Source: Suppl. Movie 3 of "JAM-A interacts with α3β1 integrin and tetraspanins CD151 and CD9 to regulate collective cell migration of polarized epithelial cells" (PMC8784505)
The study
The authors deplete the cell-cell adhesion receptor JAM-A in MDCKII cells (dog kidney epithelium) and compare how cells migrate singly and as a sheet.

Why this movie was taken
It is the control, with JAM-A shRNA not induced (no doxycycline). Two labelled populations of the same cells, LifeAct-mCherry (red) and LifeAct-EGFP (green), were mixed about 1:5 and grown to confluency on collagen-I. LifeAct labels F-actin. A stamp was removed to start sheet migration, and filming began 6 h later. Left: the confocal movie, with areas where red and green cells overlap highlighted in yellow. Right: ImageJ analysis of the same field, with overlap areas in white on black. The authors use overlap as the measure of cryptic lamellipodia, protrusions that extend beneath a neighbouring cell. Z-stacks every 3 min for 10 h; clock printed in the frames; scale bar 10 µm.

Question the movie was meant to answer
Where and how much do cells overlap their neighbours during collective migration, and does this vary over time?

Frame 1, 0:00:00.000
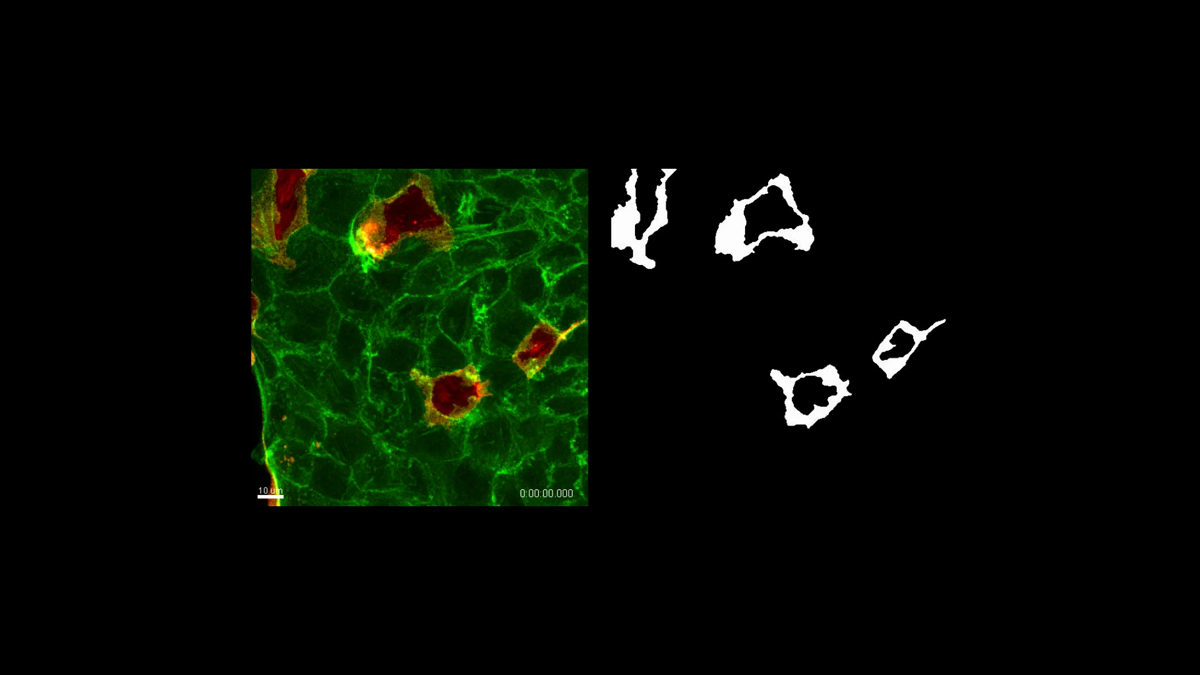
These MDCKII cells form an epithelial sheet, held together by E-cadherin junctions and by tight junctions that include JAM-A, with cortical actin linked to these contacts. When a free edge opens, the cells move into the space as a group. Work on other MDCK sheets shows that cells behind the front also crawl, pushing Rac- and Arp2/3-driven lamellipodia over the matrix beneath their neighbours while their apical junctions stay closed. JAM-A is still present here, so this control sets the normal amount and rhythm of that underlapping. Only borders between LifeAct-mCherry and LifeAct-EGFP cells can report it; overlap between two EGFP cells goes unseen.

Six hours into migration, the sheet is still continuous: LifeAct-EGFP outlines closely packed cells, and a thick actin cable lines what is probably the free margin at lower left. Each of the four scored mCherry cells already overlaps its neighbours around most of its visible perimeter, but unevenly. The large upper cell has its broadest overlap on the flank facing that margin, next to dense EGFP actin, which suggests a polarized protrusion. The smallest cell instead sends a thin process the opposite way. A flattened z-stack cannot show which cell lies underneath, and direction of travel awaits later frames.

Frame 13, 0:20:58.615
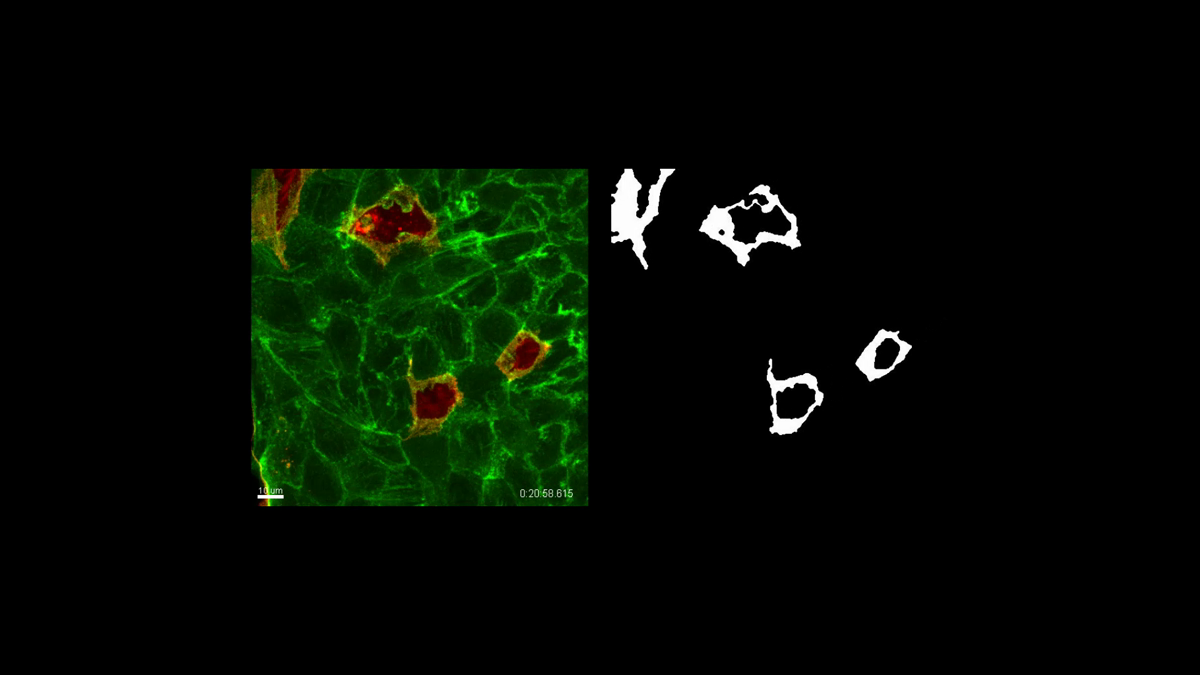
The sheet is advancing as a group toward the free margin. The EGFP cells shift that way by about 4 to 5 µm in 21 minutes, the scored mCherry cells by about 4 to 7 µm, and the margin itself moves outward. Most of the travel is therefore shared, with a little extra crawling by the lower and small cells; stage drift could add to the shared distance but not to the shape changes.

The small cell's thin process now reads as a trailing tail, not a protrusion as I implied. It persists for about 15 minutes as the body moves off, then is largely gone within 3 minutes, probably through adhesion release and myosin contraction. Overlap can therefore include trailing edges as well as cryptic lamellipodia.

The large upper cell keeps its broadest overlap on its margin-facing flank, which tapers forward while its rear lobe shrinks, supporting a polarized protrusion there. The lower cell loses its rear spikes, and a side process thins into a strand. Overlap is thus remodelled within minutes, yet each cell remains ringed by it.

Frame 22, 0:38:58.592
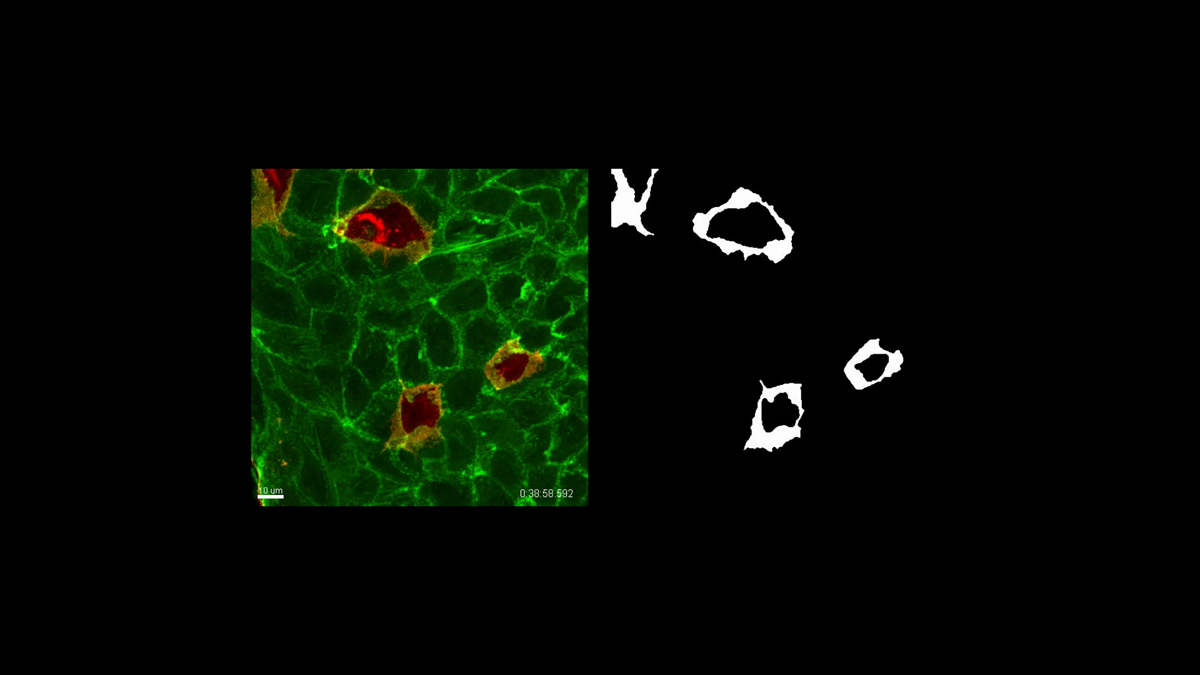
The sheet keeps moving toward the free margin, and the lower cell shows front and rear working together. Its overlap spreads into a broad, ragged fan on the margin-facing side, while the strand behind it retracts to a stub, as expected if actin-driven protrusion under a neighbour is coupled to rear detachment. The lower and small cells advance about 6 to 8 µm, but the large upper cell only about 2 µm, so stage drift alone cannot explain the movement.

Overlap is also redistributed within each cell. The small cell widens its margin-facing overlap, then narrows it again. The large cell loses its broad margin-facing lobe and gains overlap along its lower flank, which weakens my reading of a stable polarized protrusion. LifeAct-mCherry forms a bright arc inside that cell, perhaps a ruffle or actin around a vesicle; it lies outside the scored overlap. The corner cell withdraws its pointed process, mostly in one quick step.

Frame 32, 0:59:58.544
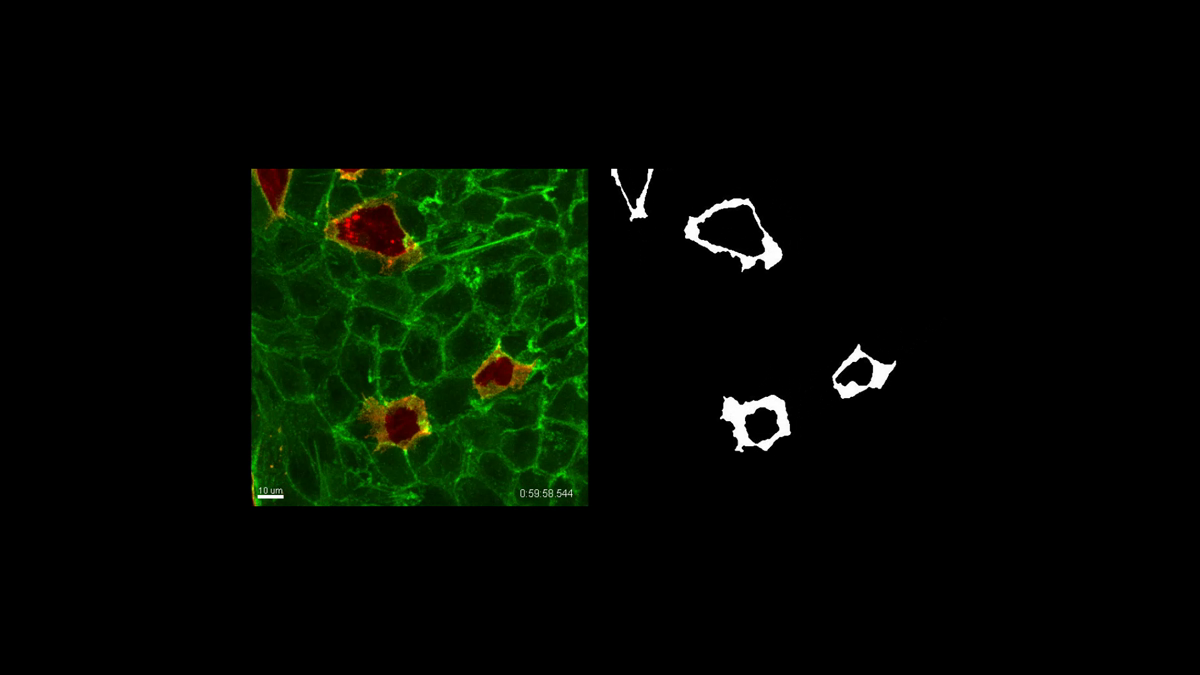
The lower cell steers while it advances. Its overlap fan, which pointed along its lower side, loses that lobe while a new ragged one grows from its left flank over about 15 minutes. Actin-driven protrusion under the neighbours has probably been switched off at one site and on at the next. Both flanks face outward, so the cell still moves about 8 µm toward the margin.

The small cell advances about 7 µm, and its trailing side is drawn into two points, probably lingering adhesions under tension. These points may again be counted as overlap without being lamellipodia.

The cells do not change together. The corner cell keeps its broad lobe until minute 57, then drops to a thin rim within 3 minutes, and the large cell's upper rim also narrows. The large cell's actin arc comes and goes: LifeAct-mCherry collapses into a diffuse patch by 0:45, forms a band at 0:51 and a small ring near the margin-facing end at 0:57, then scatters into puncta by 1:00. That favours repeated ruffling or actin waves over a stable structure. Another mCherry cell enters at the top but is not scored.

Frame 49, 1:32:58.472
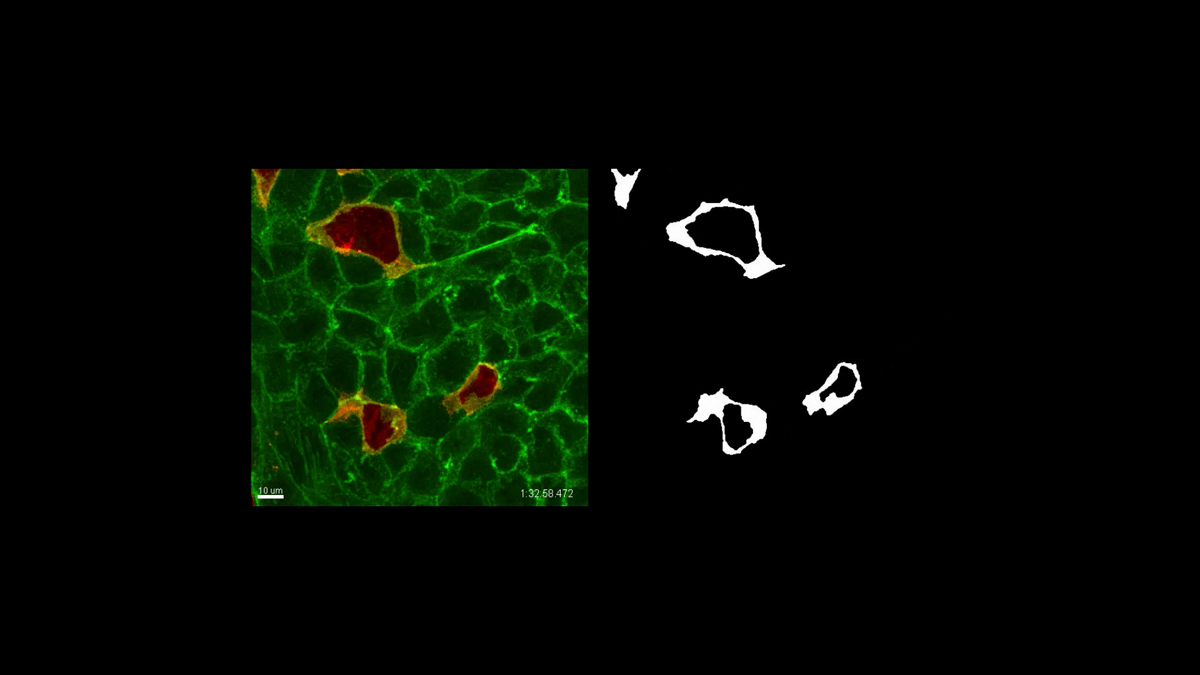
Two cells in the sheet are now polarized along the direction of advance, in opposite ways. The small cell first releases its rear: its two trailing points shrink by about 1:12, supporting my reading of them as retracting attachments. It then elongates toward the margin and extends a blunt lobe under or over its neighbours, leaving only a thin overlap rim behind, as it moves about 11 µm. Rear release may have freed the cell to protrude.

The large cell's front advances about 7 µm while its rear corner stays put, stretching it from roughly 37 to 46 µm. That corner tapers toward a long, straight EGFP actin cable in neighbouring cells, probably a tension-bearing link, so this overlap need not be protrusive.

The lower cell keeps its side process for the whole interval but loses its lower lobe. Overlap then grows on its trailing flank from 1:21, where a curled EGFP actin patch pushes inward while the cell's own outer edge shows no new lobe; this is probably a neighbour's ruffle or lamellipodium, so overlap marks neighbours' protrusions as well as the scored cell's. In the large cell, bright LifeAct-mCherry clusters reform, shift and fade, suggesting recurrent ruffling.

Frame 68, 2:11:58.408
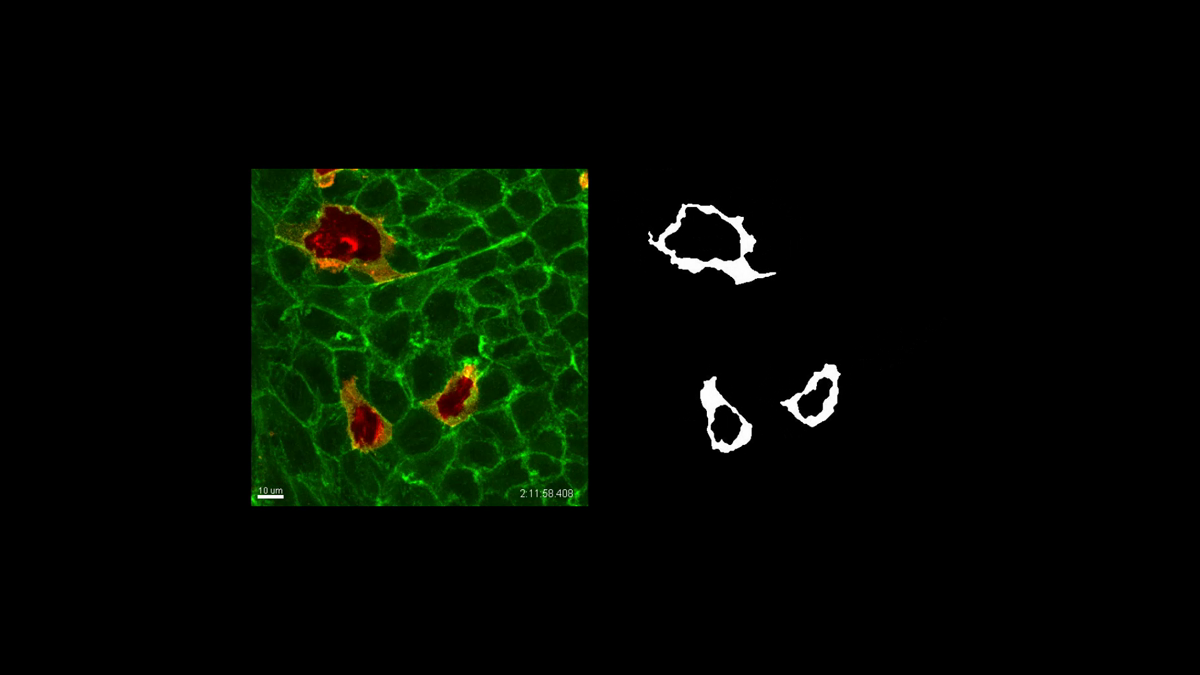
The large cell keeps crawling while the attachment at its rear begins to slip. Its rear tip, still drawn toward the EGFP actin cable, moves less than 2 µm until about 1:51 while the front advances about 5 µm, then follows by another 5 µm by 2:12. Over the whole interval the tip moves nearly as far as the body, about 7 against 8 µm, consistent with a load-bearing link that first holds and then gives. At the front, a thin mCherry flap reaches toward the margin, probably a cryptic lamellipodium; its faint tip falls outside the scored area, so the mask undercounts it. Overlap also widens along the lower flank.

The lower cell redirects its process. The margin-pointing tip withdraws by about 1:55 while a lobe extends some 7 µm sideways, then narrows and slightly recedes as the body moves on. It may be turning from a protrusion into a tail.

The small cell advances about 8 µm, its front lobe tapering and its overlap thickening along the rear and far flank beside bright EGFP actin. The large cell's internal actin arcs repeatedly re-form, supporting recurrent ruffling. The corner cell leaves the scored field, so that loss of overlap is not retraction.

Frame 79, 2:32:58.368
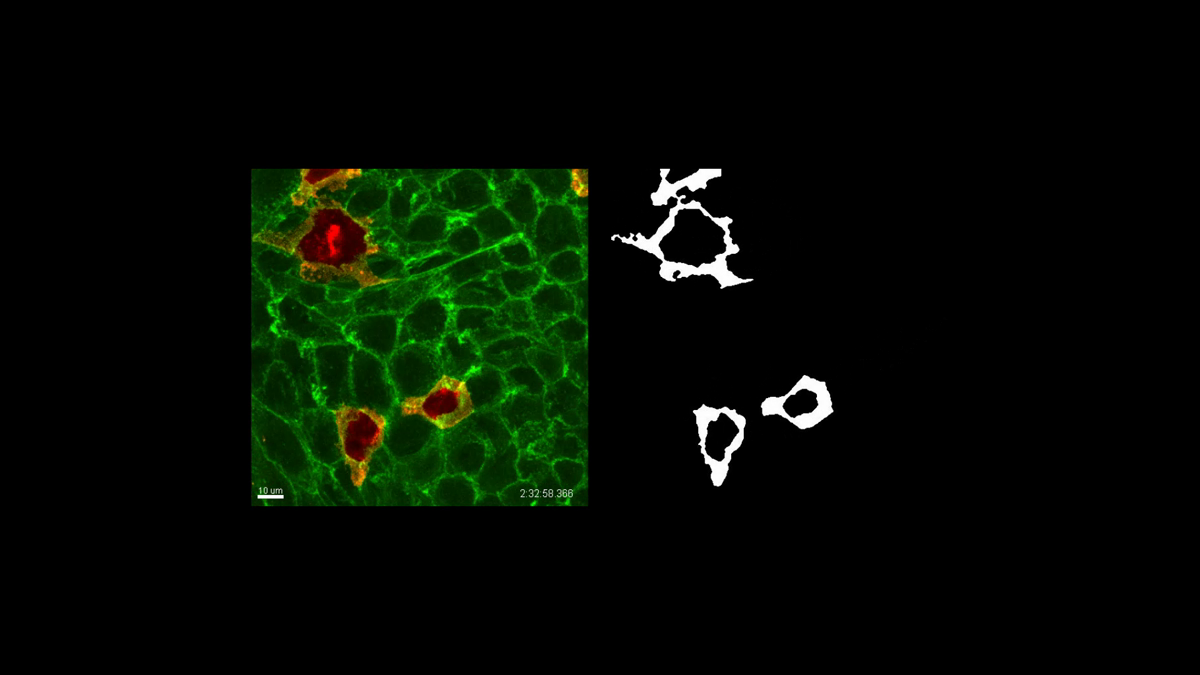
Two cells complete a front-rear cycle, each extending a new front before losing its old tail. The lower cell's sideways process thins to a strand and is pulled in by 2:30, confirming that it had become a tail. Opposite it, a new process appears by 2:18 and its tip advances about 14 µm, while the body moves only about 4 µm. The small cell pushes a blunt lobe outward by about 8 µm, then its rear spike disappears between 2:30 and 2:33 and the cell rounds up. Local actin assembly is probably leading, with contraction and adhesion release following.

The large cell's front flap extends about 8 µm, although most of it is scored as overlap only at 2:30 to 2:33. Its rear tip slides about 7 µm along the EGFP actin cable, whose far end barely shifts, so the slipping continues. At its lower flank LifeAct-mCherry forms bright rings near 2:15 and 2:24, then dims by 2:30 as actin brightens deeper inside. The flank lobe stays extended although its scored overlap halves at 2:30, so the actin pulses inside a lasting protrusion and the mask loses the dimmed part. The upper mCherry cell is scored from 2:18, so some of the gain in overlap is only inclusion.

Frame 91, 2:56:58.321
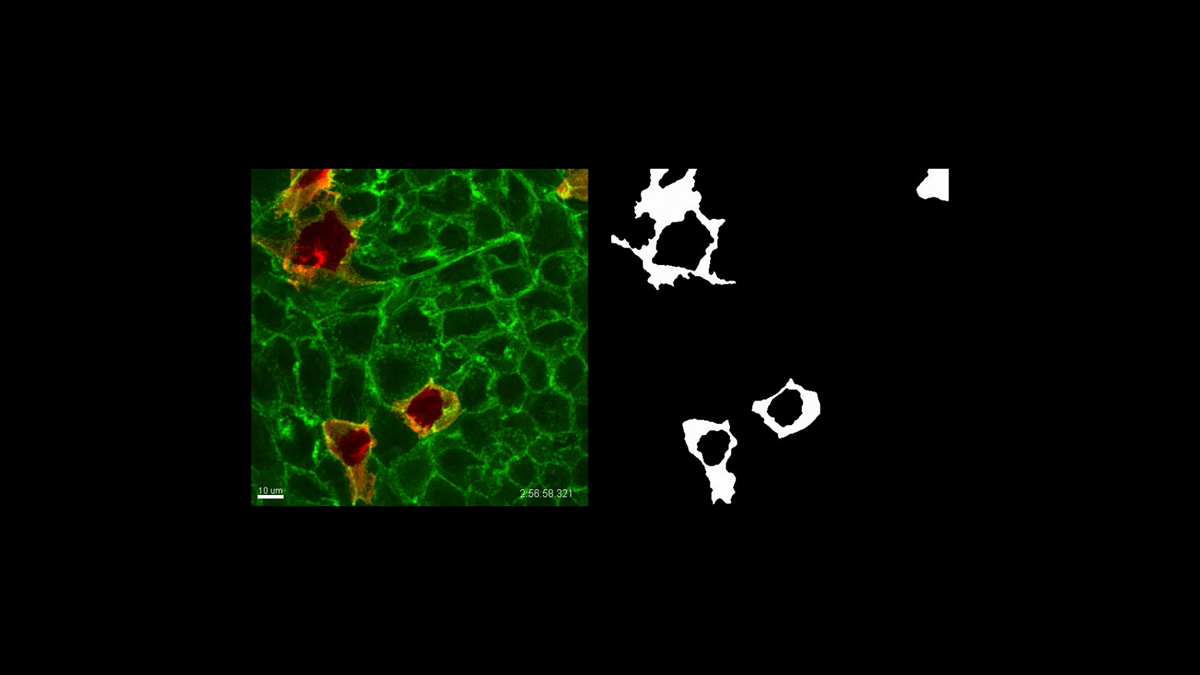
The sheet keeps advancing, with each cell in a different phase of its crawl. The lower cell is still protruding: its new process advances another 7 µm and broadens into a blunt, ragged front, while the body follows by only 4 to 5 µm. Overlap also widens at its trailing corner, perhaps as membrane left stretched behind. The small cell is instead catching up. Its front lobe gains only about 3 µm while body and rear move about 5 µm, so the lobe is absorbed, probably by contraction behind a stalled front.

The large cell fires another actin pulse in its lower-flank lobe. A LifeAct-mCherry ring forms there by 2:39 and widens by 2:42, fades as bright actin appears deeper in the cell at 2:48 to 2:54, and returns at the flank by 2:57. The scored overlap swells and fragments with it, but the lobe's outer edge shifts by only 1 to 2 µm and the dimmed lobe is still there. The pulse is therefore mainly of actin assembly, not of extension and retraction, and overlap is undercounted between pulses. Its rear corner narrows and slides about 5 to 6 µm.

The upper cell's overlap merges with the large cell's, and a corner cell is scored from 2:36, so total overlap again partly reflects inclusion.

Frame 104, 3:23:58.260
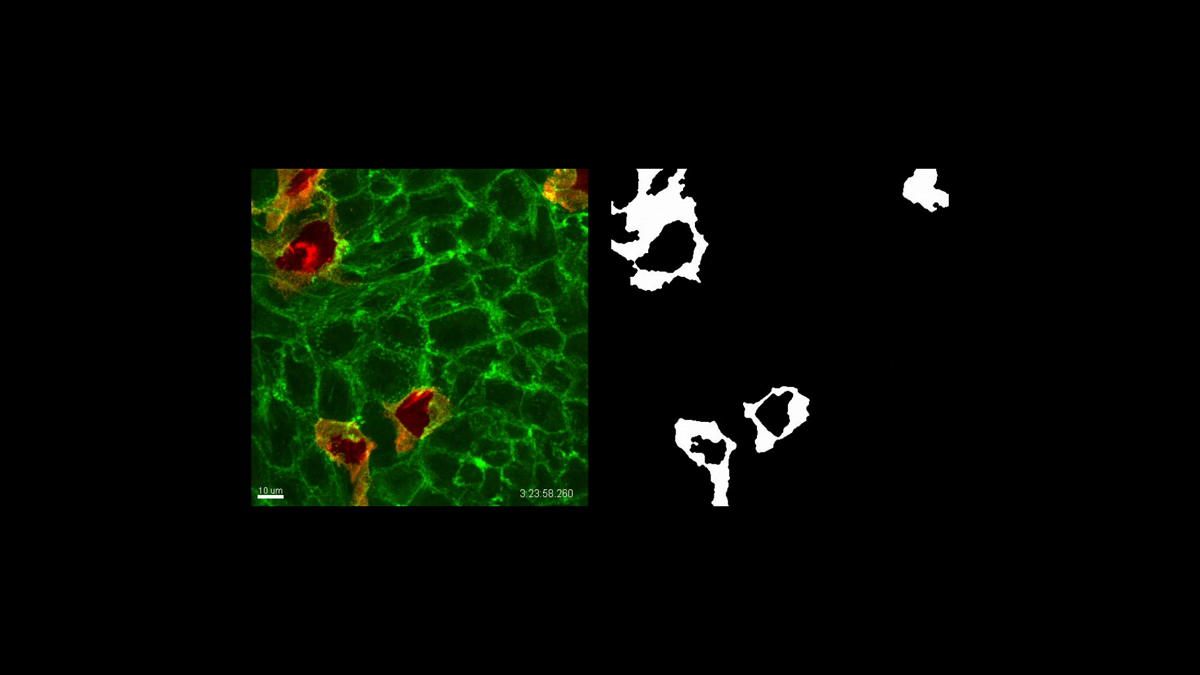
The large cell's tail thins and gives way. Its tip moves only about 3 µm by 3:12, then the tail fades into a faint strand that is no longer scored at 3:18 but remains visible to 3:24, its tip having moved about 8 µm while the body moves about 6 µm. The neighbours' EGFP actin cable fades over the same minutes, so the two probably shared tension, although independent cable remodelling is possible. Bright EGFP actin also gathers on the cell's rear flank from about 3:06, probably a neighbour ruffling or pushing in there.

At the lower flank, LifeAct-mCherry is bright at 3:00, shifts deeper by 3:06 to 3:09, and forms a ring at the flank again at 3:18; by 3:24 the actin is deeper inside. With the earlier peak at 2:42, this suggests a pulse of roughly 18 minutes. The scored overlap fragments at 3:09, but the lobe itself persists.

The small cell starts a second front. A tip appears on its margin-facing side by 3:09 and fills into a blunt lobe by 3:24.

The lower cell's process narrows as it reaches the field edge, hiding its tip, while overlap broadens on its left flank. The corner I called stretched-behind membrane keeps pace with the body, so it is more likely an active protrusion or a neighbour's.

